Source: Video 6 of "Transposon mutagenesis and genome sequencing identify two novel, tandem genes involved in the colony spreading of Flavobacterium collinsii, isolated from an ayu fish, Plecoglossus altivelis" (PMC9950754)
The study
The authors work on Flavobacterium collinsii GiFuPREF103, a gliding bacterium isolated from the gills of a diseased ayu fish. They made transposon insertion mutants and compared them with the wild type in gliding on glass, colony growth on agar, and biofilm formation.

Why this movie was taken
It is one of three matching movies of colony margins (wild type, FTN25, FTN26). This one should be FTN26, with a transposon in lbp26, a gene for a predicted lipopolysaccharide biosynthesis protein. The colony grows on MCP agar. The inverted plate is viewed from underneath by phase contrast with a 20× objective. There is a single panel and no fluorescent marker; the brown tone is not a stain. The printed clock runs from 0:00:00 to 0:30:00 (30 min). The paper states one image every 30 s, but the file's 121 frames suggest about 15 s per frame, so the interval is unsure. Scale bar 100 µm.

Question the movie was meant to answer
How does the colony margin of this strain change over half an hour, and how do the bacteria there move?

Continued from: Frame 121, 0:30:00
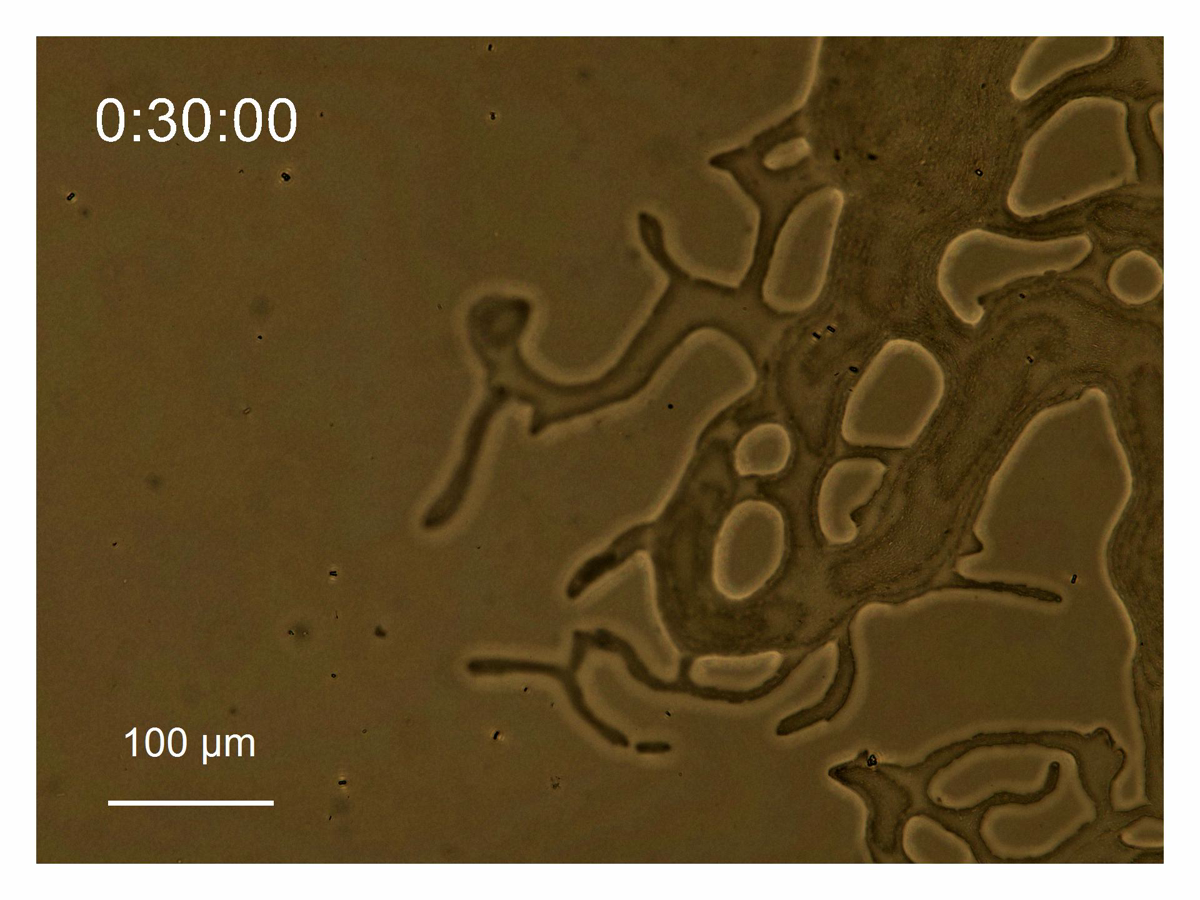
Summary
Rod-shaped *F. collinsii* cells spread here as a cohesive, branching collective, probably gliding in a shared fluid film. The trunks keep their layout for 30 min while streaks and dark patches shift inside them, suggesting internal streaming. Thin branches change most. At about 1:30 a tongue meets a stalk; its neck snaps by 2:00 and the tongue withdraws. From about 6:15 a finger grows roughly 70 µm from the outer arm, at 6–8 µm per minute until 15:15; it slows by 18:30, then stalls as cells redistribute within its shaft and club.

Strands below the main loop separate between 6:15 and 11:15. One rejoins by about 14:30, and a second by 15:15. A detached forked strand extends about 40 µm between 14:15 and 24:00. By 16:30 it has fused with a small cluster at the end of the loop's branch, and that cluster then parts from the branch. The strand stalls, and the cluster rejoins the branch by about 25:45. By 30:00 outlines are nearly static, although the forked strand's lower end still advances. Cells probably deform the film edge only when enough push together.

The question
The movie answers this partly. The margin changes by local, reversible extension, retraction, fusion and separation, with little general advance. Frames at 6:15 and 14:15 show the finger emerging; 14:15 and 24:00 show the detached strand advancing; 24:00 and 30:00 show outgrowth largely stopping and the strand reconnected.

Tip movement within minutes and shifting streaks support collective motility, so this strain, presumed to be FTN26, has not lost it. Individual paths, speeds and reversals are unresolved on agar. In the companion glass movie listed as FTN26, some single cells glide at about 1 µm per second, so gliding itself survives the insertion. In the companion wild-type colony movie the margin is far more mobile: many small isolated groups move ahead of it, and only about half of the branch area stays in place over 5 min, against about four fifths here. That fits weaker collective spreading in this strain, but thinner wild-type branches lower the overlap, each strain has one field, and without a complemented mutant the difference cannot be assigned to *lbp26*.

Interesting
First, the detached strand advances without visible trunk supply (most clearly 19:15 to 24:00, when even the cluster it joined is cut off). Its own cells may drive the film. I am fairly confident of the movement, less of the cause, since a thin, unseen film might connect it. Sparse fluorescent labelling, a proton-gradient inhibitor and a nongliding mutant would test this.

Second, enclosed islands beside the upper trunk shrink while much of the outer edge holds; the elongated one's trunk-side tip recedes by nearly 40 µm over the movie. Cells may invade concave, fluid-rich corners more easily, or capillarity may round the gaps. The shrinkage is clear, the mechanism uncertain. Tracking cells and fluid beads with motility blocked would separate these.

Third, the side strand under the main trunk draws back about 9 µm between 21:15 and 24:00, then extends again from 26:15 and stops at its former tip by about 27:45. Re-covering wetted agar may be easier than advancing onto dry agar, so the film edge may be pinned at its old limit. The positions are clear, the cause a guess. Higher-magnification tracking with film-height measurements, repeated in wild type, would tell.

